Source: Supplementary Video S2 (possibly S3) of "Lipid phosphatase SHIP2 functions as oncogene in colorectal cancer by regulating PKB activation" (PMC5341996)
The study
The authors study SHIP2 in patient tissue and in human colorectal cancer cell lines, using inhibitors and stable shRNA knockdown, and test cell survival, signalling, migration, invasion and adhesion.

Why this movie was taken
It is part of a 2D ring-barrier migration assay comparing SHIP2 knockdown cells with non-target shRNA control cells. Cells grow to a confluent layer around a circular barrier on a coated coverslip; the barrier is removed and the open area is filmed, with 10% serum present. The line is HCT116 or CACO-2 (the text and the supplement disagree on numbering), and whether this file is control or knockdown is not certain. Single unlabelled greyscale panel, transmitted light, no fluorescent marker; the cell layer is at the right and the open area at the left. One image every 12 min, 121 frames, about 24 h. No scale given.

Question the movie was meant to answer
How do the cells at the edge move over a day once the barrier is gone, how far, and in what direction?

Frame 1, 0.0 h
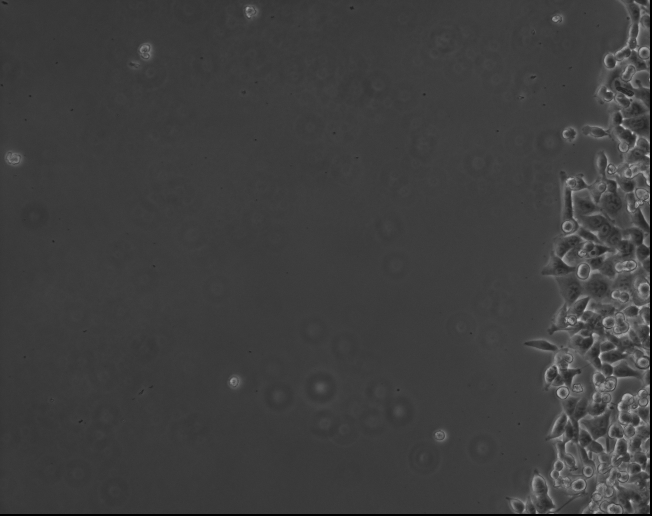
These are human colorectal cancer cells, an epithelial sheet held loosely together by cell-cell junctions and attached to a coated coverslip, now bordering ground freed by removing the barrier. In such sheets, losing neighbours on one side lets edge cells extend actin-driven protrusions, form new integrin adhesions and pull forward, while followers move up or divide behind them. PI3K makes the membrane lipid PI(3,4,5)P3, which helps polarise protrusion and supports survival through Akt. SHIP2 converts it to PI(3,4)P2, itself a signal for protrusion and adhesion, so knockdown could plausibly change migration either way. The assay probes how far and how directly the edge advances; serum also permits proliferation.

At the start the sheet has barely entered the open area. Its margin is ragged, with gaps between cells, and many border cells are flat and angular. Some have pointed ends facing the free surface, and one spindle-shaped cell projects ahead of its neighbours, so a few have probably already begun to polarise outward. Phase-bright round cells sit among or on the sheet, especially where it is densest; they could be mitotic, poorly attached or dying. The few round cells or remnants in the open area look unspread, probably left over from seeding or barrier removal.

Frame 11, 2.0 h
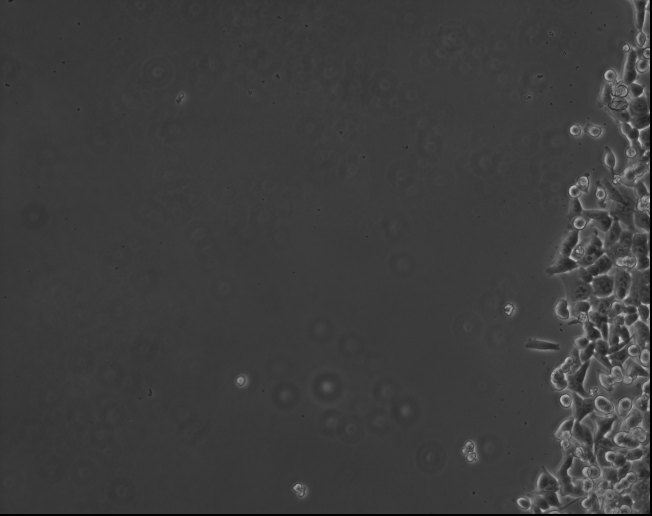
The sheet is remodelling its margin more than advancing it: after allowing for a drift of the field by about half a round-cell diameter, the main edge has hardly moved in two hours. Border cells are still exchanging flat for compact shapes. A tapered cell ahead of the upper margin rounds up within 0.4 h; it puts out short points again at about 0.6 and 1.2 h but does not regain its tapered form, and is compact at 2.0 h. A long, thin border cell collapses its extended form between 1.8 and 2.0 h. Both probably let go of substrate adhesions, though rounding for mitosis is possible; I see no clear division there.

The spindle-shaped cell is now separated from the sheet, yet it has advanced only slightly. Losing neighbours has therefore not been enough to make it migrate quickly; weak traction or unstable polarity could explain this.

Several round cells in the open area sweep the same way without spreading, then slow, and some collect beside a stationary one. Their shared direction suggests passive transport by the medium, not crawling, so they should not count as migrating cells.

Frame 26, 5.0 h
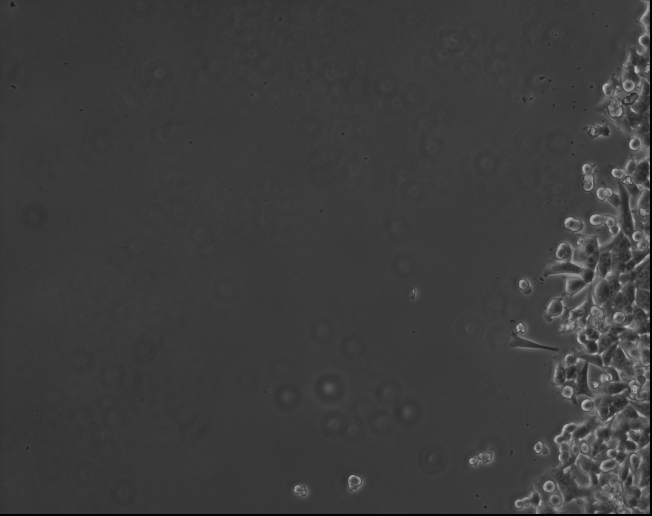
The isolated spindle-shaped cell is now establishing a front and a rear. Until about 3.6 h it stays short and nearly parallel-sided. It then lengthens and by 5 h has a fan-like end facing the open area and a thin tail toward the sheet. The front advances much further than the tail, so the cell has mostly stretched. Actin-driven protrusion and new front adhesions probably outpace release at the rear; this supports slow polarisation more than a lasting failure to polarise.

The sheet itself still makes little net progress. One pointed border cell extends slightly outward, while a flat neighbour withdraws its thin margin and becomes teardrop-shaped by about 4 h. Gaps open between them and more cells round along the upper margin, suggesting that contractility, weak adhesion or loose junctions offset local protrusion. Round cells still drift in from the open area and slow near the sheet, so they do not represent outward migration.

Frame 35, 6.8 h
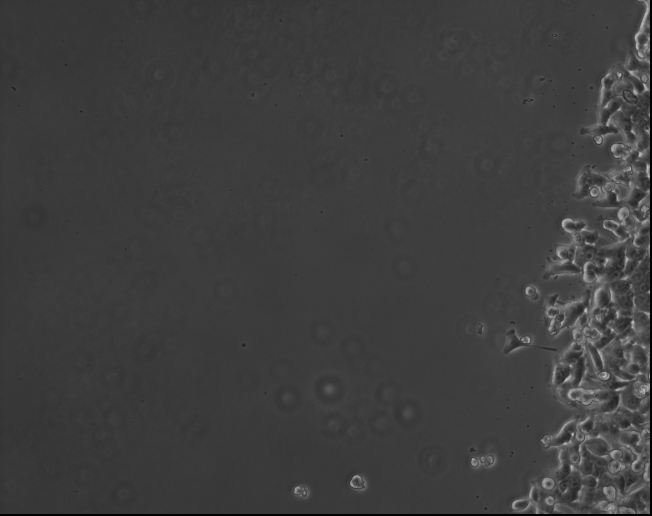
The sheet is now adding cells and regaining spread area near its margin. Two neighbours just behind the edge give the first clear divisions: one rounds up by 5.2 h and the other by 5.6 h, and by 6.0 h each is a cleaved pair. Cells entering mitosis dismantle most focal adhesions and stiffen their actin cortex, which explains the rounding. One pair has begun to elongate and flatten by 6.8 h.

Rounded cells along the upper margin respread from about 5.6 h, extending thin, ragged lamellae and narrowing gaps. Their earlier rounding was therefore at least partly reversible, rather than death or lasting detachment; some may be daughters of divisions I did not see. Net outward gain is still local and small.

The isolated cell broadens its front into a triangular fan and creeps outward, while its thinning tail stays in place. Polarity is thus persisting, and slow rear release probably limits its speed.

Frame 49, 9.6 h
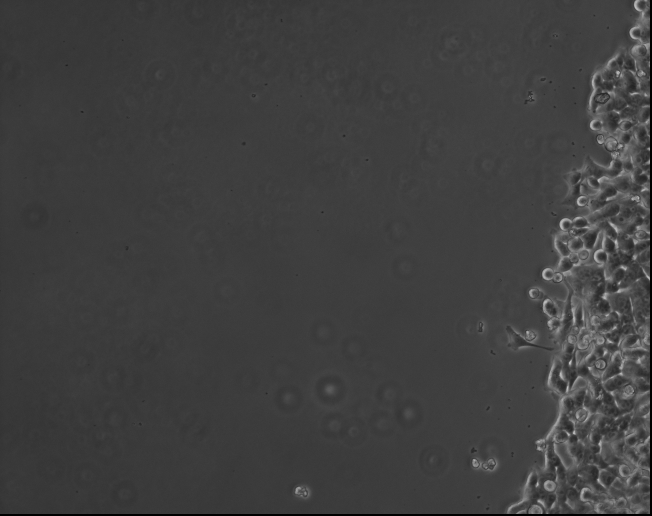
The sheet is now closing its own gaps more than invading open ground. Behind the edge, cells spread and pack together, filling inlets between the earlier lobes, and the lower margin becomes a smoother, nearly continuous contour by 8.6-9.2 h. Respreading, new contacts and probably the added daughter cells can account for this; the mean edge gains about two-thirds of a round-cell diameter, more than in any earlier interval, but unevenly.

Edge protrusions remain short-lived. The long pointed cell at the upper margin and a ragged border cell lower down are still extended at 9.2 h, but round cells occupy both places by 9.6 h. Loss of adhesion or mitotic entry could explain this; I cannot confirm division. Near-simultaneous rounding would favour a shared disturbance over chance mitoses.

The isolated cell splits its fan into two opposed arms by 7.8-8.2 h. At 8.6-8.8 h its tail breaks visibly: the cell end becomes blunt, leaving a short rod near the sheet, and by 9.0 h a thin tail spans the gap again. The rear probably recoiled and re-extended, unless a strand too thin to see persisted. The body barely moves during the break, so slow rear release is not its only brake. It withdraws the lower arm by 9.6 h, again with almost no net advance; competing fronts probably contribute.

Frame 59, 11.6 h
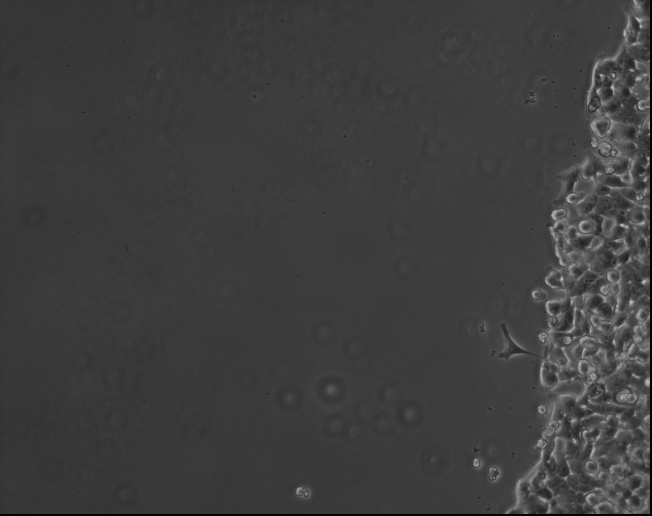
The sheet now moves outward more coherently, though still only a small distance, and it gains ground mainly by respreading and filling in. The row of round cells at its upper end has given way to flattened cells, and the inlet below them is shallower. This favours reversible rounding there over death. A fan-shaped border cell extends spiky protrusions further into the open area, and the lobe beside the isolated cell moves out slightly. Behind the edge, a broad flat region becomes crowded with compact cells; one cell that is round by 10.6 h looks two-lobed at 11.2 h, probably dividing. Lower down the contour is less stable: a notch opens by 11.0 h and small round cells appear along it.

The isolated cell regrows its lower arm by 11.6 h, again stretching between opposed fronts. Its body creeps outward, while the sheet reaches its tail. The visible tail shortens, perhaps through rear release or because the sheet covers its tip; renewed contact is possible but unproven.

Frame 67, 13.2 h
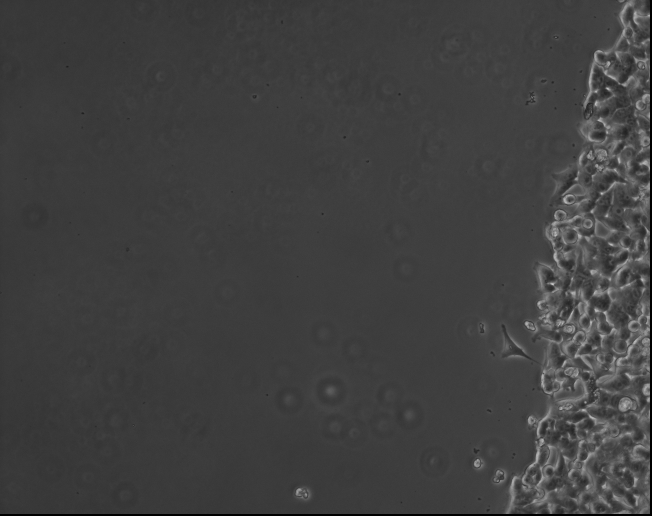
Respreading along the border again gains the sheet a little ground, by turning compact cells into protruding ones. Just above the isolated cell, a rounded border cell opens from about 12.4 h into an angular cell with a pointed outward edge. Lower down, a ragged protrusion appears by 12.2 h and lengthens into a narrow process by 13.0 h. A round cell at the upper lobe also flattens behind a thin lamella, and the small round cells along the lower contour largely give way to flatter ones. Recovered adhesion and actin-driven spreading probably explain these changes. The fan-shaped border cell persists, so some protrusions are lasting longer than I described earlier, while the lobe behind the isolated cell's tail is again crowded with round cells.

The isolated cell repeatedly reshapes its two arms with almost no net advance. Its tail comes close to the sheet but shows no clear lasting junction.

One round cell crosses the open area between 12.2 and 12.6 h, then slows beside the margin; its speed again indicates drift, not crawling.

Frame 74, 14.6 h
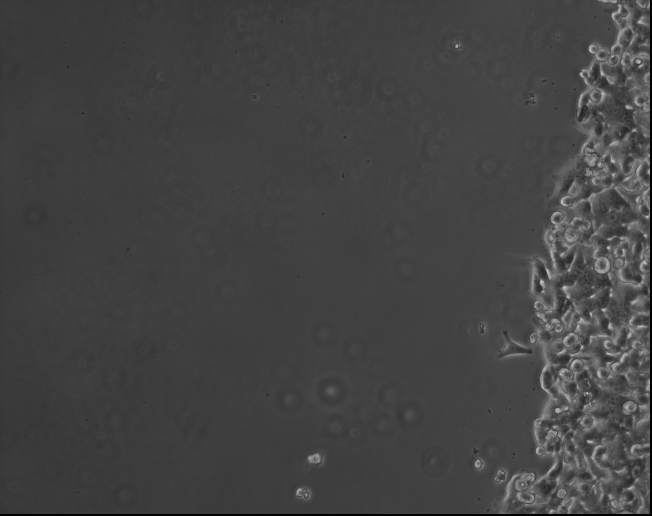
The border is cycling back toward weaker attachment in several places, yet this does not stop the sheet's slow creep: its mean edge still moves out by about a quarter of a round-cell diameter, much the same pace as before. By 14.0 h flattened cells of the upper lobe have begun to round, and by 14.6 h round cells line its edge; others gather on the lowest lobe. The narrow process noted earlier is lost by about 14.0 h. Not every cell retreats: the fan-shaped cell keeps its thin, spiky lamella. Local contraction or adhesion turnover could produce this patchy pattern. Behind the edge, a large round cell present by 14.0 h may be in mitosis, but has not cleaved by 14.6 h.

The isolated cell keeps its opposed arms until its tail, close to the sheet, shortens to a blunt, thick end at 14.6 h and the upper arm also contracts. This supports partial rear release, yet the front barely advances.

A dark needle beside the margin swings between frames, so it is probably a loose fibre, not a protrusion.

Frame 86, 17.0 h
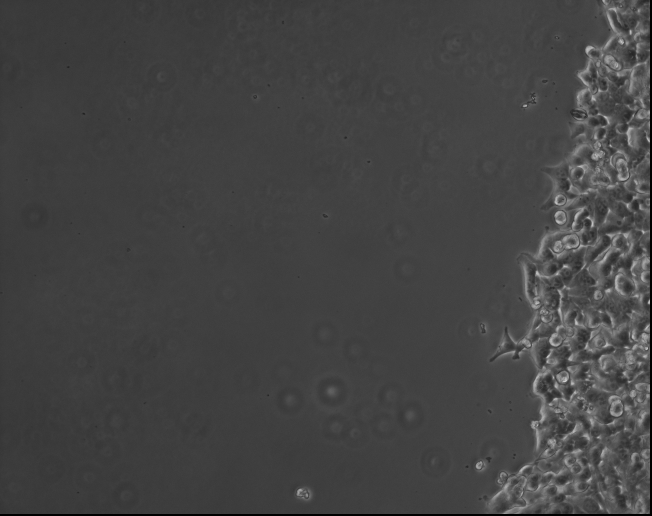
The sheet keeps gaining ground at its slow, steady pace while adding cells and spreading. The large round cell behind the edge, noted as possible mitosis, turns irregular by 14.8 h and two-lobed by 15.0 h; the pair begins to flatten into the layer from about 15.4 h. A deeper neighbour rounds by 15.2 h and cleaves into two small daughters by 15.8 h. A paired cell in the border lobe and several two-lobed round cells elsewhere at 17.0 h look like further divisions. Proliferation in serum is therefore probably supplying part of the expansion.

The lowest lobe exchanges round cells for a packed, flatter layer that moves outward, again showing that the rounding was reversible. The fan-shaped border cell lengthens its spikes, while the spindle-shaped cell above the isolated one stretches mainly along the margin.

The isolated cell's tail meets border cells from about 15.8 h and shortens by 16.6 h. By 17.0 h a process with a small spread foot has pushed out from the border beside it, so the narrow bridge now seen between cell and sheet is probably a neighbour beginning to leave, not the isolated cell rejoining. Contact is likely, though a junction is unproven. The isolated cell's front creeps only slightly, so the sheet is mostly catching up.

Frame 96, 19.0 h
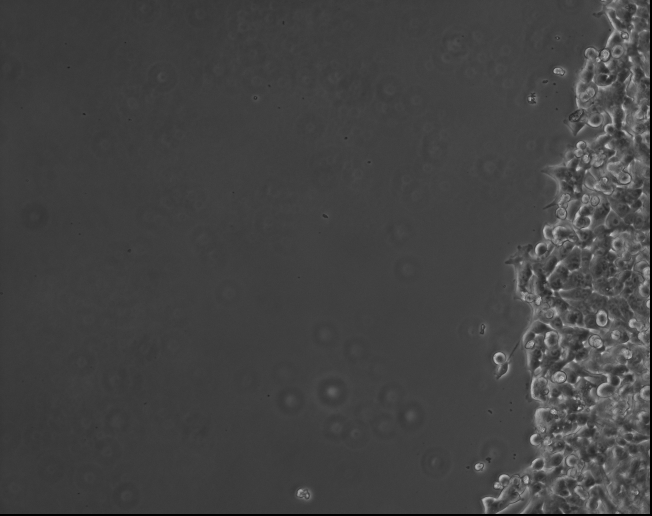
The sheet is now losing a cell into the open area, while the isolated cell loses its hold. From 17.2 h the process beside the isolated cell is a distinct second spindle-shaped cell lying alongside it; by 18.0 h its body is outside the sheet, and from 18.2-18.6 h it trails a long, thin tail toward the border. Outward traction with slow rear release would stretch such a tail.

The isolated cell narrows at 18.4 h and is round by 18.6 h. Mitotic entry or adhesion collapse could explain this, and contact with its neighbour may contribute; it has not cleaved by 19.0 h.

Along the sheet, the spindle-shaped border cell spreads a ragged protrusion outward from its upper end, and the margin behind the emigrating cell moves out slightly. Round cells reappear elsewhere along the border, so attachment is still cycling and net gain is small.

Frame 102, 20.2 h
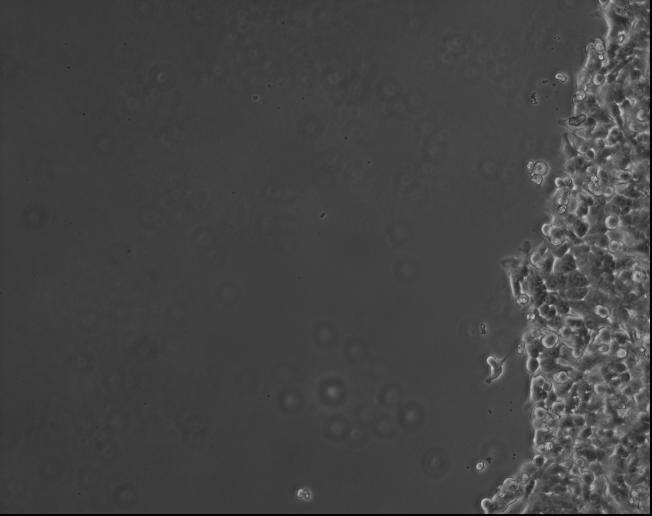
The isolated cell divides, which resolves its earlier rounding: by 19.2 h it is a cleaved pair, so mitotic entry, not adhesion collapse, explains the rounding. From 19.4 h the pair merges visually with the emigrating spindle-shaped cell, probably as the daughters respread against it, and I can no longer separate the three. The long tail still reaches the border at 20.2 h, so rear release remains slow and the group barely advances.

The sheet loses ground higher up. The fan-shaped border cell, its longest-lasting protrusion, keeps its spikes until 19.6 h and loses them by 19.8 h, leaving round cells there. Just above, a cluster of round cells lies at the margin by 20.0 h and well outside it by 20.2 h. It probably detached from the border and drifted; such speed without spreading is not crawling.

Elsewhere, the spindle-shaped border cell broadens its outward protrusion slightly, and cells behind it pack into a tighter mosaic. Local adhesion loss therefore largely offsets the gains.

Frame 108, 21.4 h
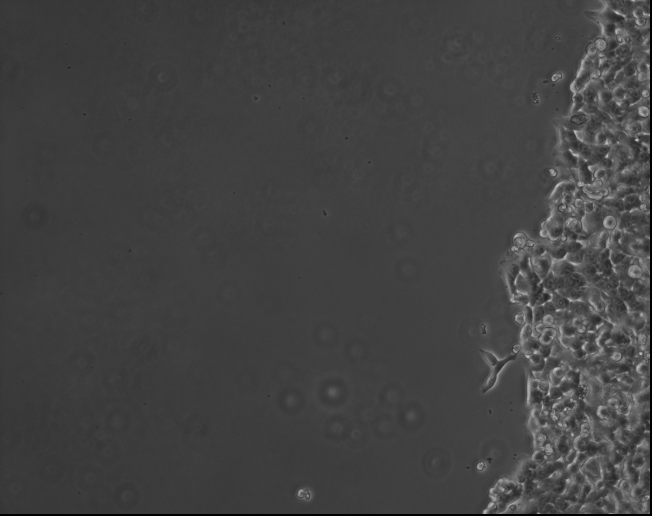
The group in front of the sheet is respreading after division. By 20.4 h its compact body opens into arms, and by 20.6 h it is Y-shaped: two arms probe the open area and a third reaches the border. The thin tail has given way to this thicker process, which still touches the sheet at 21.4 h. Renewed integrin adhesion and actin-driven protrusion probably drive the shape, but diverging arms pull against one another, so the group barely advances. I still cannot assign the arms to individual cells.

The upper margin recovers too. From about 20.8 h, rounded border cells flatten behind a smooth, arched lamella, and cells higher up spread into pointed forms facing outward, so the recent loss of attachment was again partly reversible. The lowest lobe does the opposite, roughening into a cluster of round cells.

The detached cluster sweeps along the margin, slows by 20.8 h and lodges above the spindle-shaped border cell without spreading. This supports drift, not migration.

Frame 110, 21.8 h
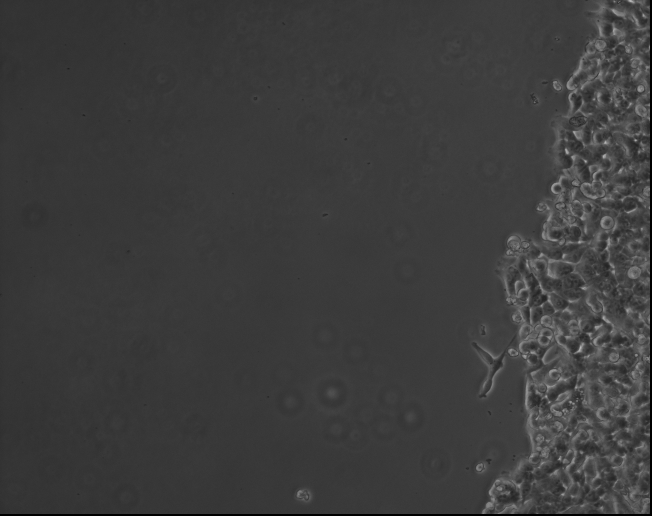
The group ahead of the sheet is stretching further, not yet migrating. Its upper arm lengthens into the open area and the lower arm slightly, while the process toward the sheet thins to a fine tail by 21.8 h that still lies against the border. Actin-driven protrusion at the two fronts is probably pulling against a rear that has not released, and the body creeps only slightly outward.

Attachment at the border remains unstable. The smooth, arched lamella I read as recovery collapses by 21.6 h, leaving a round cell in its place, so that gain was short-lived. A rounded profile also appears in the space behind the spindle-shaped border cell; it could be a flat cell contracting or a neighbour moving in. The lowest lobe does the reverse, its round cells partly giving way to a smoother contour.

A small round cell passes down the upper margin without spreading, again suggesting drift, while the detached cluster stays lodged. Net advance is negligible.

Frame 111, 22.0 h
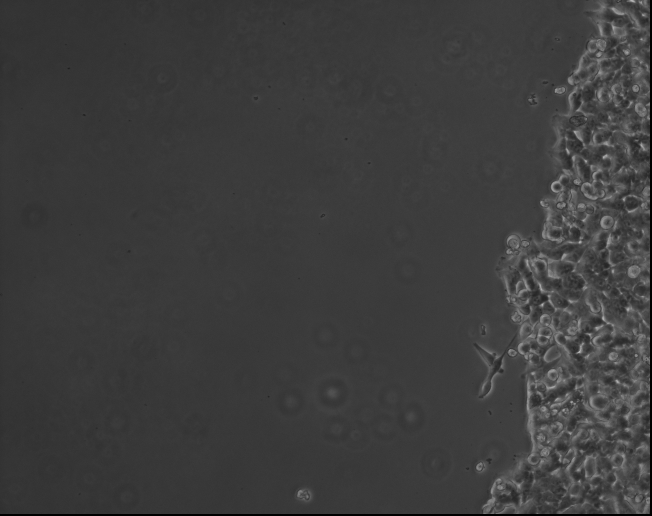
The group ahead of the sheet stays stretched between its opposed fronts and unreleased rear, so it remodels its outline without migrating. Both outward arms keep their reach, and the fine tail still lies against the border. The lower arm's flared tip narrows, while a swelling behind it becomes more distinct, set off from the centre by a thin neck. This could be a separate cell body, which would fit the earlier division, or cytoplasm shifting along one arm; I see no boundary that would settle it. A short side projection also contracts to a small knob, probably a failed protrusion or a bleb.

The border gains no ground. Where the arched lamella collapsed, round cells persist, so that attachment has not recovered. The rounded profile behind the spindle-shaped border cell persists too. Deeper in the layer another cell looks rounder, perhaps entering mitosis, but one interval cannot show this.

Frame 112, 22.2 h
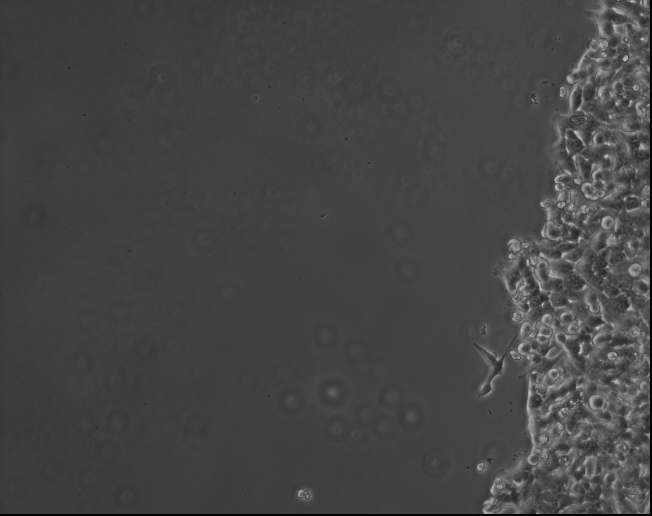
A cell deep in the layer is rounding further, which strengthens the case for mitotic entry: its oval outline at 22.0 h is now nearly circular. Loss of adhesion and cortical stiffening would produce this, but it has not cleaved. The image also sharpens in this interval, so its brighter rim, and another round cell that becomes distinct behind the border near the group's tail, are not by themselves signs of change.

The group ahead of the sheet again remodels without advancing. Its lower swelling becomes broader behind a shorter tip, still joined by a narrow neck, and the small side knob is largely resorbed, so that protrusion was transient. The rear process thickens near the body yet still reaches the border, so the rear has not released.

Just below that contact, a border cell shows a more distinct thin, pointed process into the open area, probably an actin-driven probe. Beside the tail, a small round cell becomes irregular and lobed, perhaps by blebbing; one interval cannot separate that from death or a drifting cell turning over. Net advance is negligible.

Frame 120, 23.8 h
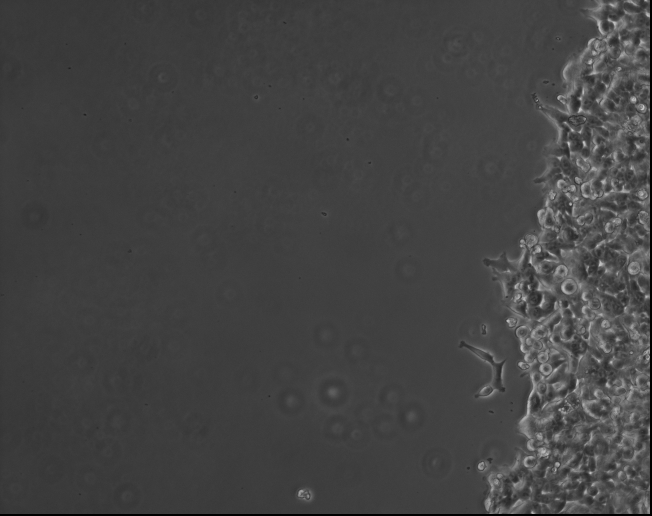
The group ahead of the sheet finally releases its rear. The fine tail still points to the border at 22.8 h and is gone by 23.0 h, probably because its last adhesions failed and it recoiled. The body nevertheless stays almost in place while the upper arm reaches further out, so rear attachment was not the only brake; opposed fronts still pull against each other. By 23.2-23.8 h the lower swelling becomes a distinct oval body joined to two elongated segments, supporting a separate cell, perhaps a daughter.

The border regains protrusive activity. The spindle-shaped border cell extends a forked process. Higher up a rounded lamella appears, and a short, spiky protrusion lengthens from about 23.2 h into a long, pointed process that reaches a small particle lying on the open substrate by 23.8 h. The thin process below the former tail contact fades by 22.6 h but is seen again from 22.8 h, so that probe persists or re-forms.

The deep round cell gives way by 22.6 h to a smaller bright body beside a lobed one, then to a spread, lobed profile by 22.8 h, consistent with division though cleavage is unresolved. Behind the spindle-shaped border cell, one cell is round by 22.8 h and cleaves into two daughters by 23.4 h, while its neighbour rounds by 23.2 h. After nearly a day, outward gain remains small and uneven.

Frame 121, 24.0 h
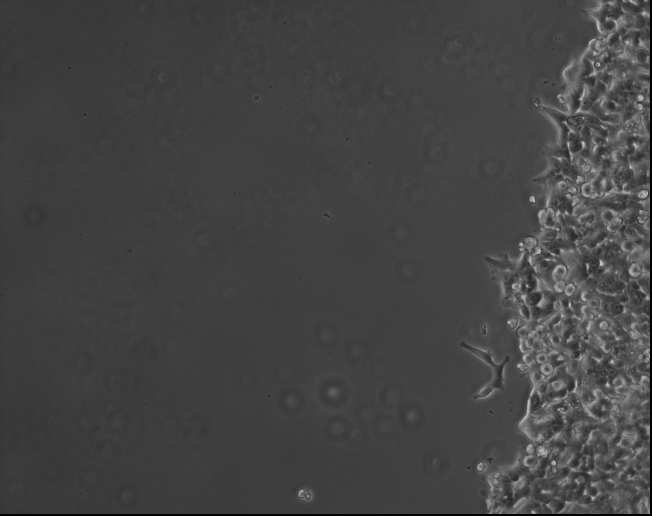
The sheet ends the day still adding cells while it gains little ground. Behind the spindle-shaped border cell, a large round cell, the one that rounded by 23.2 h, has cleaved into two smaller round daughters within this interval, a clear completed mitosis. The neighbouring round cell, probably a daughter of the division at 23.4 h, now looks larger and more oval.

Edge protrusions keep changing shape. The long pointed process higher up keeps its reach, its tip touching the small particle on the substrate. That particle becomes more compact, but it also changed outline before contact, so this shows neither retraction of the process nor a pull on the particle. The forked process persists with a sharper tip, and another below the upper process narrows. A small, irregular bright body now lies just outside the margin, perhaps shed from it; it is unspread, so not migrating.

The group ahead of the sheet keeps its opposed arms and hardly moves. Over 24 h, division, respreading and gap filling produced modest, uneven expansion, with little persistent single-cell migration. Without a matched control of known identity, this cannot be attributed to SHIP2.

